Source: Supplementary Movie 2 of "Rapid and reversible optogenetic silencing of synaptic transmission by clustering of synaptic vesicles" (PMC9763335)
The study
The authors fuse a variant of the plant photoreceptor CRY2, which self-associates under blue light, to the synaptic vesicle protein synaptogyrin (SNG-1). They test what light activation of this fusion does to synapses and behaviour in C. elegans, zebrafish and mouse neurons.

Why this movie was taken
It belongs to the crawling assays. Young adult C. elegans expressing optoSynC in all neurons (transgenic animals are in an sng-1(ok234) mutant background unless stated otherwise) crawl on plain agar plates, filmed in greyscale transmitted light; no fluorescent marker is shown. Left panel, labelled "optoSynC before light": before the light stimulus. Right panel, blue border, labelled "optoSynC after light": after blue light stimulation. The crawling assays used 470 nm light in 5 s pulses; the intensity for this movie is not stated, nor whether both panels show the same animals. Worms also have their own short-wavelength photoreceptor, LITE-1. The printed clock, read as min:sec:centisec, runs for about 1 min; playback is 5x. No scale bar.

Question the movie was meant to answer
How does the worms' crawling compare before and after blue light, and does it differ between the panels?

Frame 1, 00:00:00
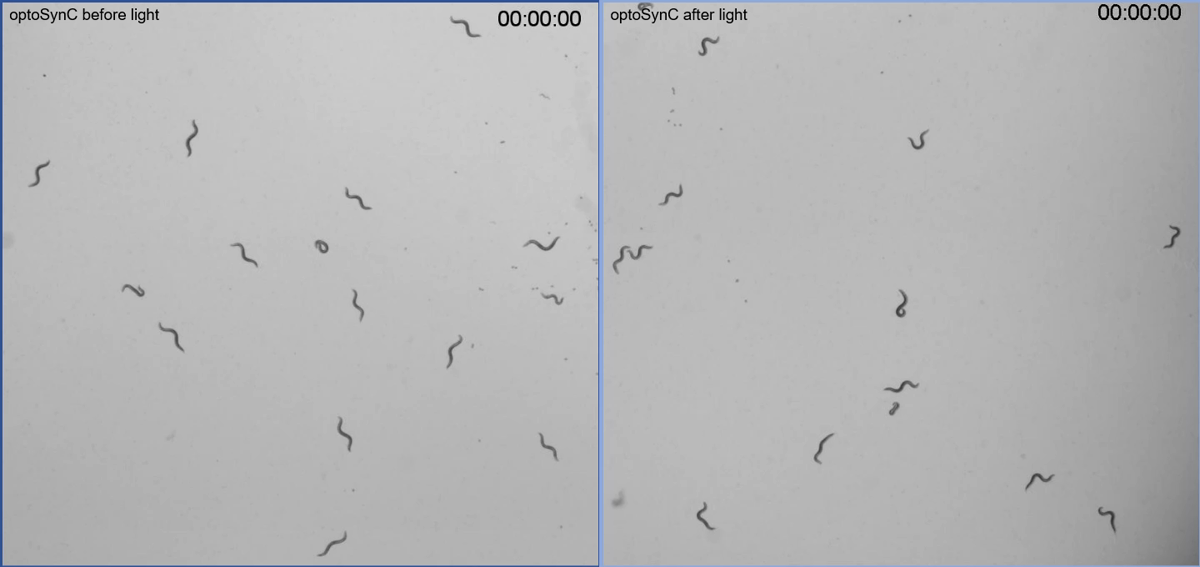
Each young adult worm crawls by passing a dorsoventral bend along its body. Excitatory cholinergic motor neurons contract body-wall muscle on one side while GABAergic motor neurons relax the opposite side, and premotor interneurons set forward or backward drive. All of this depends on synaptic vesicles being mobilised, docked, fused and recycled fast enough to sustain transmission. In these animals the vesicle protein synaptogyrin carries a CRY2 variant in every neuron, so blue light should make the tags self-associate and could tether vesicles to one another. If that keeps vesicles from reaching release sites, motor output should fall and crawling should slow or stop; the movie tests this at the level of the whole animal.

At time zero the unstimulated worms are dispersed over bare agar, and most hold the regular S-shaped posture of a crawling animal, so patterned bending is present; one is coiled into a ring, perhaps in a deep turn. The worms after light also hold bends, several sharply flexed or curled, so they have not all gone straight. A still cannot separate a travelling wave from a frozen posture, so speed is unknown for both groups. Any later difference must also be weighed against LITE-1 light responses and possibly different animals.

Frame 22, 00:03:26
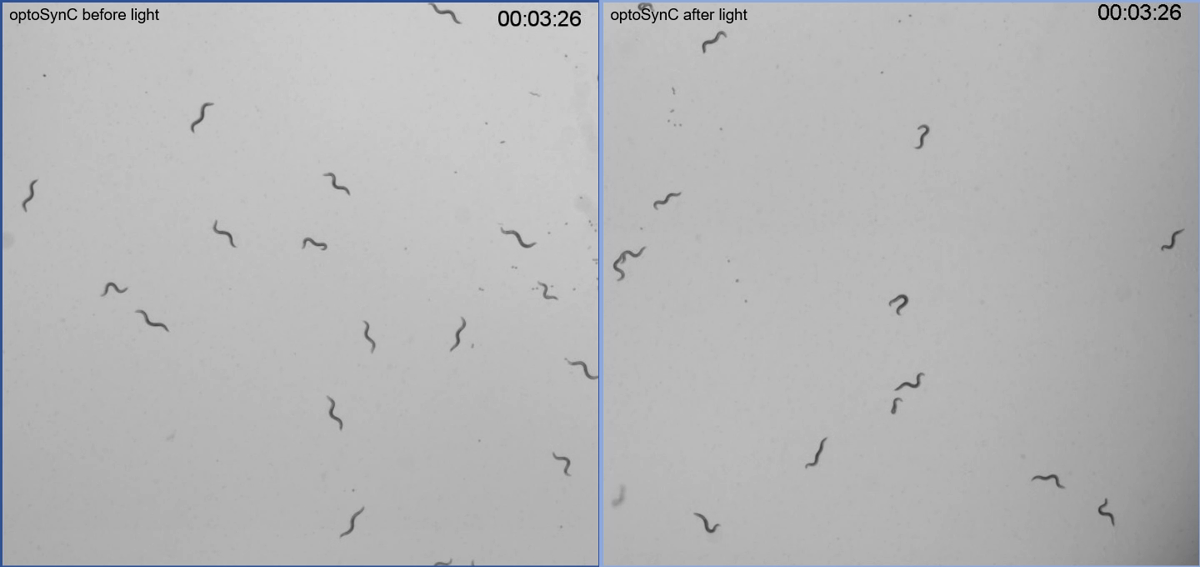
The unstimulated worms are crawling steadily, while the worms after light still bend but make little headway, so the light-treated animals have slowed without being paralysed. In about 3.4 s the typical unstimulated worm travels about half a body length along its own axis, and the fastest about three quarters, bends passing down the body as they go. The ringed worm unwinds progressively into a crawling posture, which supports the earlier guess of a deep turn.

After light, the typical worm shifts only about 0.15 body length and none more than a quarter. Their curves still change slowly: a tightly curled animal opens into a hook almost in place, and another swaps a U shape for a hook. The motor circuit therefore still produces alternating bends, but weakly or at low frequency. Clustered vesicles probably reduce transmitter release without abolishing it. LITE-1 activation promotes escape movement, and wild-type worms sped up about fourfold during strong 470 nm light in other work (PMC12135013), so it does not readily explain slowing. Without a light-only control, other effects of light or pre-existing differences between animals remain possible.

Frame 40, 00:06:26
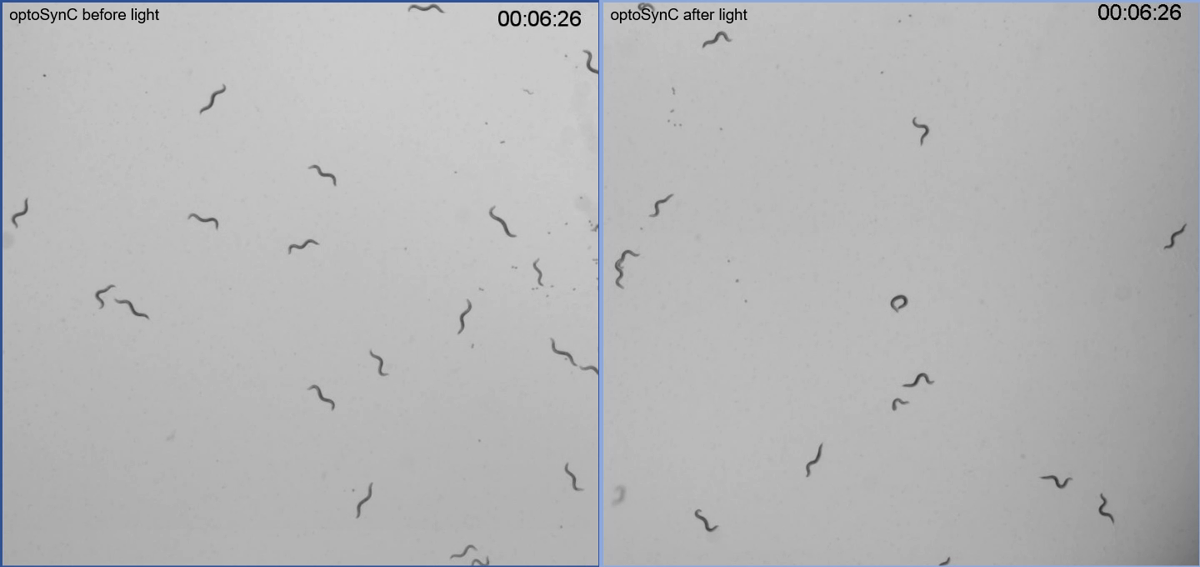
The speed difference persists: unstimulated worms keep crawling, while worms after light produce slow bends with little progress. Over these 3 s, most unstimulated animals again advance about half a body length or more, with bends passing continuously along the body. One bends sharply beside a neighbour, probably redirecting its path.

After light, most advance only about a tenth to a quarter of a body length. Their S-curves do shift along the body, but slowly, and they move forward by a correspondingly small amount. Low bending frequency, rather than slipping on the agar, therefore seems to limit speed. Near the middle of the group, one hooked worm gradually closes into a ring without travelling. Body-wall muscle on one side can thus still contract strongly, which argues against general muscle weakness and refines my earlier "weakly". Reduced vesicle supply probably slows the circuit's alternation; uneven loss of cholinergic and GABAergic output could favour prolonged curling, but this movie cannot separate them.

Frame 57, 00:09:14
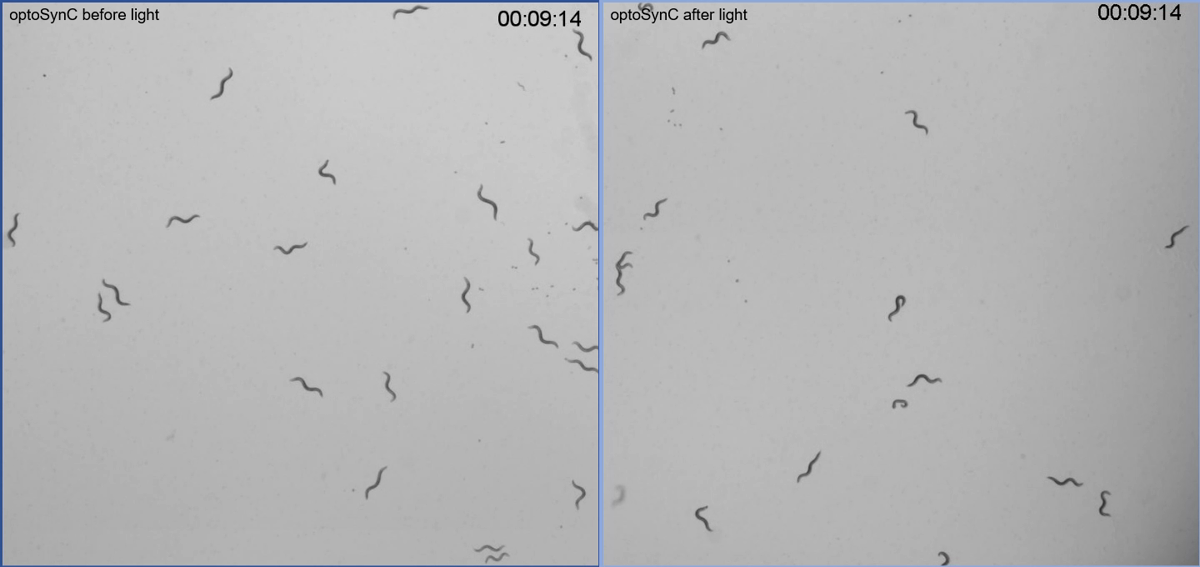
The worms after light still complete turns and pass bends along the body, so their nervous system retains coordinated alternation and mainly lacks pace. The ringed worm opens over about 2 s into a hook and then a question-mark shape, one end extending while the other stays curled. Its contracted muscle therefore relaxed in sequence. This resembles the unwinding seen earlier in an unstimulated animal and weakens my suggestion of prolonged curling from uneven cholinergic and GABAergic loss; a deep turn fits better.

Progress remains poor and uneven in this group: some worms creep up to about a quarter of a body length, two barely move, and the small curled one near the former ring stays bent in place. Residual transmission probably varies between animals, perhaps with optoSynC level or recovery since light. Most unstimulated worms still cover roughly a third to two thirds of a body length, and one bends sharply into a hook, probably beginning a turn, so turning occurs in both groups.

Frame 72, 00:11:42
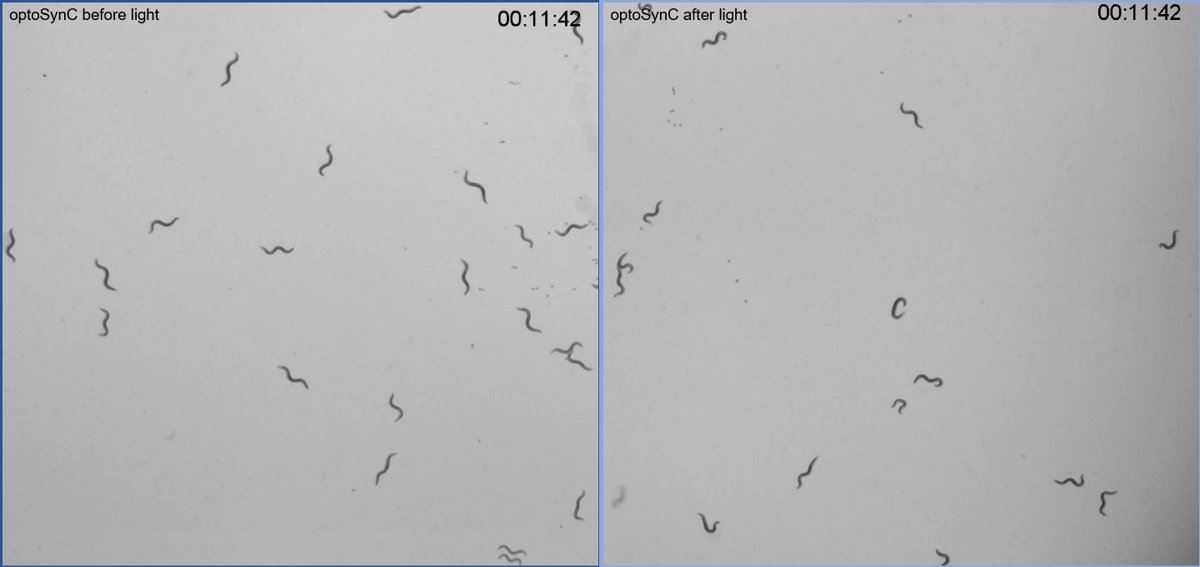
The speed gap holds, and the worms after light still bend deeply without turning those bends into travel. The formerly ringed worm loses the opposite curve at its lower end and, over about 2.5 s, goes from a question mark to an open C on the same spot, curved one way along its whole body. That makes my deep-turn reading less secure, since it has re-curled rather than crawled away, so a slow, high-amplitude wave or biased muscle drive is possible again. Another worm passes from a hook through a shallow S into a U with only a small shift, so its two sides still alternate. The small curled worm reshapes slightly in place, and the best movers cover about a quarter of a body length.

Unstimulated worms keep advancing roughly a third to two thirds of a body length. The hooked one straightens into an S and moves on, two neighbours crawl apart, and two others meet and overlap. Their circuits resolve deep bends quickly into propulsion, a step that reduced vesicle supply probably slows after light.

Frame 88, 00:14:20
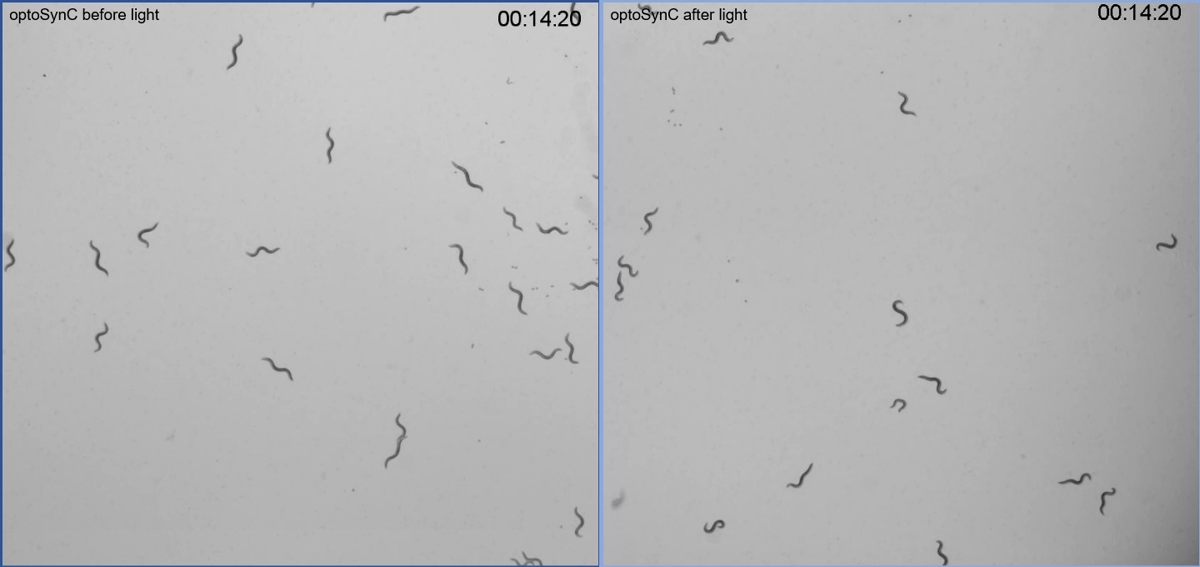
The worms after light keep alternating dorsal and ventral bends, but too slowly to gain much ground, so pace remains the main deficit. In about 2.6 s the formerly ringed worm goes from an open C to an S on nearly the same spot as an opposite curve forms at its lower end and grows. This weakens the idea of a fixed muscle bias I revived last time and favours a slow, high-amplitude wave. A second worm likewise turns from a U into a tight S almost in place. The fastest of this group covers about a quarter of a body length, most about a tenth, and the small curled worm barely changes.

Most unstimulated worms still cover roughly a third to half of a body length. The overlapping pair separates, another pair crawls toward each other and meets head-on, and one worm bends into a hook as it advances. Slower vesicle supply probably prolongs each bend after light, though crawling alone cannot identify the synapses affected.

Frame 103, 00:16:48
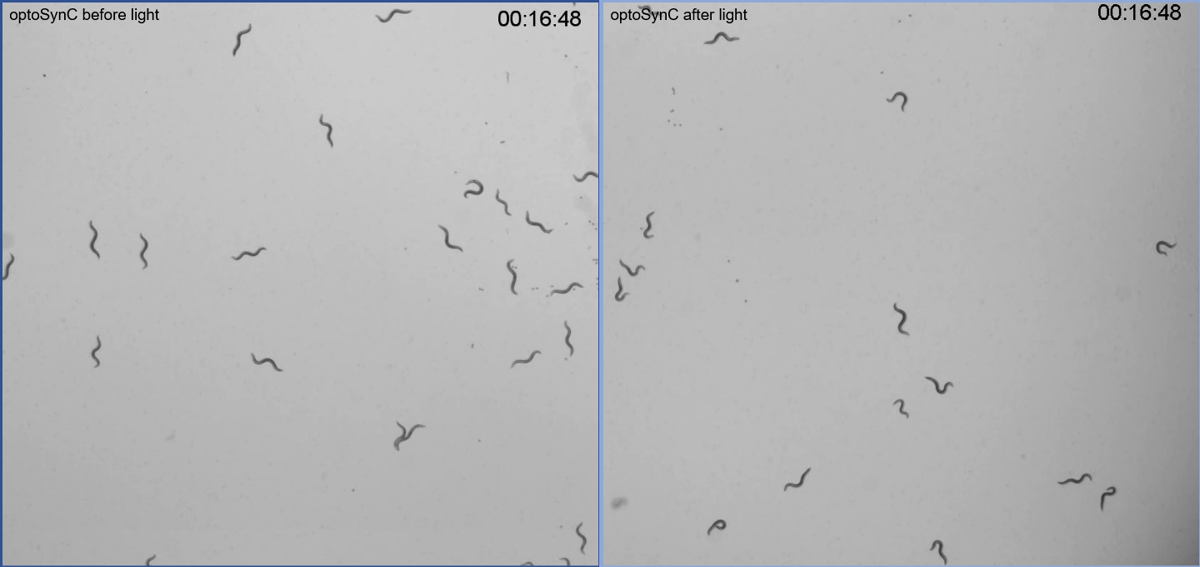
The unstimulated worms show what an intact motor circuit does with a deep bend. In about 2.5 s one crawler curls one end into a hook and then folds it back alongside its own body, probably steering into a sharp, omega-like turn. The earlier hooked worm straightens into a regular S, and one of the end-to-end pair swings across its partner. Most others still advance about a third to two thirds of a body length.

After light, worms keep reshaping with little travel. Two tighten one end into a near-closed loop almost in place, and another goes from an S to an arch. The formerly ringed worm relaxes from a deep S into a shallower one, further weakening the fixed-bias idea. The small curled worm, which I had described as staying bent, now forms an opposite curve, so its circuit also alternates. Loss of sng-1 should be common to both panels, so it cannot by itself explain the slowing; light-induced vesicle clustering remains the likelier cause.

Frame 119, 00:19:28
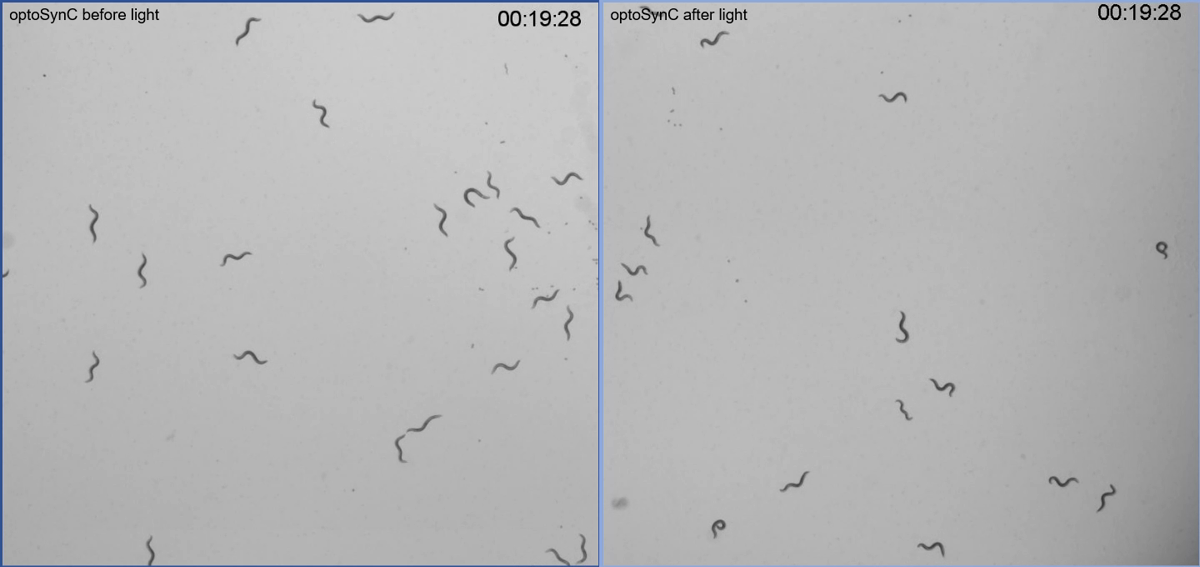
The unstimulated worms relax a fold faster than the worms after light, although unfolding does not always bring immediate travel. The crawler folded beside its own body opens through an S into a broad C in about 1.3 s, then starts an opposite bend while still near the same spot. This completes its sharp turn but qualifies my claim that these circuits turn deep bends quickly into propulsion. The overlapping pair slides apart, and most others gain a third to two thirds of a body length.

After light, of the two worms looped at one end, one opens gradually into an S over the whole 2.7 s while the other stays nearly closed; a third curls into a ring. The best mover covers about a third of a body length, most far less. Slow vesicle supply probably delays the switch between contraction and relaxation. "Intact" was too strong in my last note: the unstimulated worms probably lack native SNG-1 and rely on the fusion.

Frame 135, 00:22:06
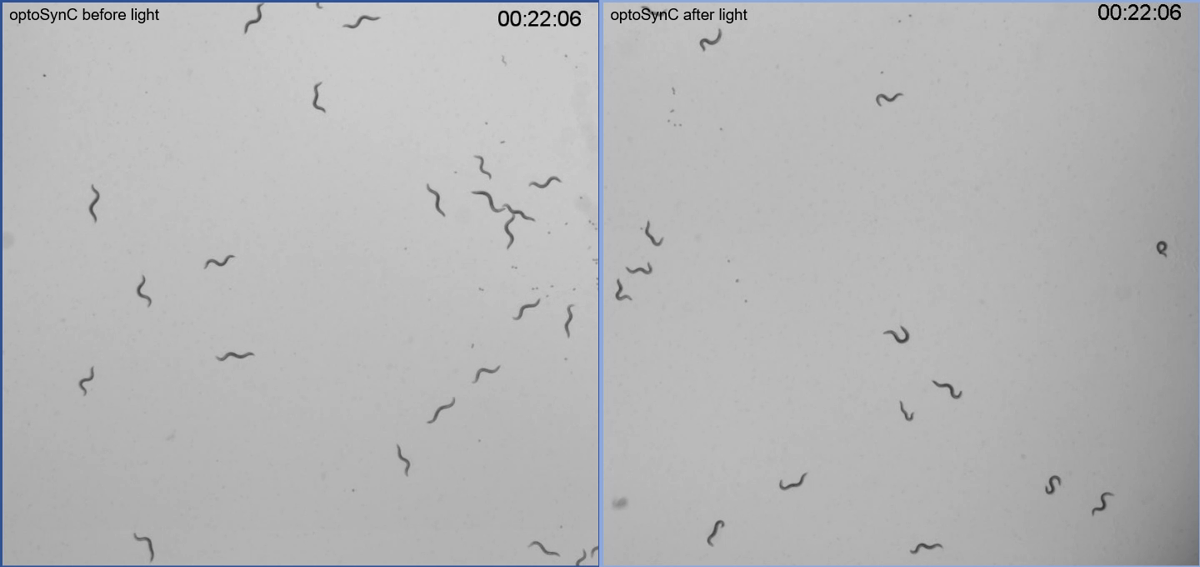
The worms after light can still release a deep bend, but they are slow to leave it and gain little ground afterwards. The one that stayed looped at one end last time now opens into an S within about 2 s, almost in place. The ringed one stays closed for the whole 2.6 s. Two others change from an S to a hook and from a shallow wave to a tight S, so alternation continues, yet the best movers gain only about a quarter of a body length. Sparse vesicle supply may leave the opposing motor neurons slow to end a bend, but one persistent ring cannot separate that from a deliberate deep turn.

Among unstimulated worms, the crawler that unfolded last time straightens its C into an S and travels about a third of a body length until it meets a neighbour. Its turn therefore did lead to propulsion, after a short delay. The end-to-end pair crawls apart, and most others gain a third to half of a body length, although one barely advances, so individual pace varies here too.

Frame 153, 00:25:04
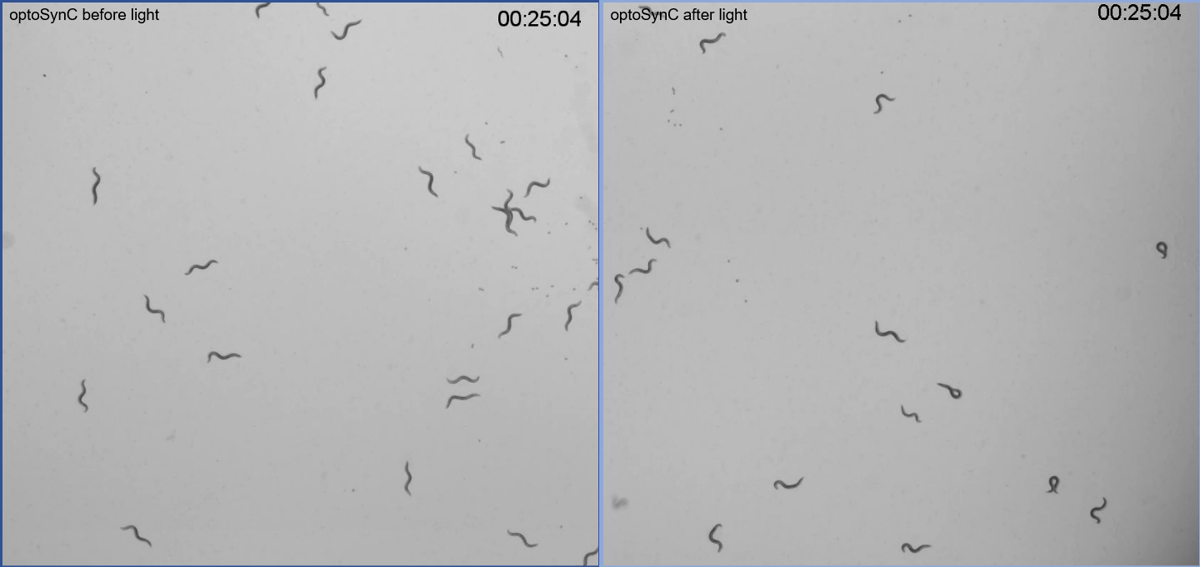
Deep coiling is now more common in the worms after light, so their circuits hold strong one-sided bends as well as cycling slowly. Two worms close one end into a loop within about 1 to 1.5 s and stay looped for the rest of the 3 s, and the ringed worm remains nearly closed; no unstimulated worm forms such a loop. Another hooked worm opens into a shallow S, so release still works. The best movers gain only about a quarter of a body length. Slow replenishment of vesicles probably delays the switch to the opposing muscle. Aversive light can, however, trigger reversals and omega turns in worms generally, so LITE-1 could contribute to the looping, though less readily to the low speed.

Most unstimulated worms still gain about a third to two thirds of a body length. Two approach head-on and glide alongside each other, while others crawl over one another into a three-worm cross, so contact does not halt their bending.

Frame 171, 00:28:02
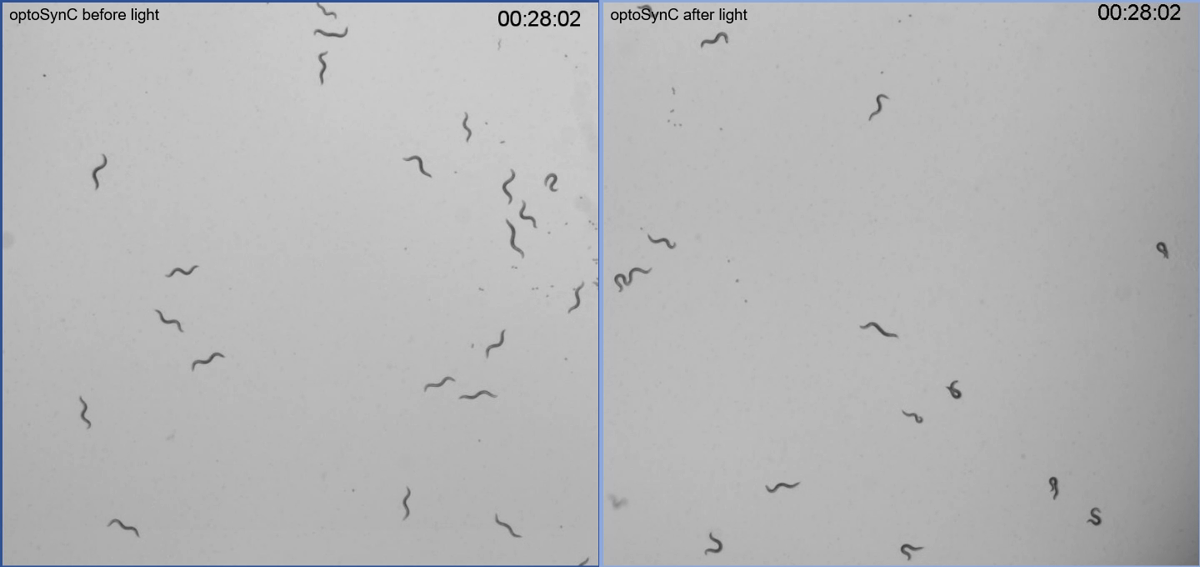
The coiled worms after light are still reshaping but stay in their deep bends throughout these 3 s, so their circuits look slow to switch sides rather than locked. The ringed worm has now stayed nearly closed for about 9.5 s, and the two newer loops persist through this whole interval. One of them draws its free end in over about 2 s to form a tighter coil, while the other frees its lower end. Such persistence makes a brief escape turn triggered through LITE-1 less likely, and probably reflects weak or delayed drive to relax the contracted side.

Other light-treated worms convert bends into little travel: one packs its body into tighter waves against a neighbour, and the best mover flattens from an S to a shallow curve while gaining about a quarter of a body length.

Most unstimulated worms advance about a third to half of a body length. The three crossed worms separate, the side-by-side pair crawls past each other, and a nearby worm curls into a question mark, probably starting a turn.

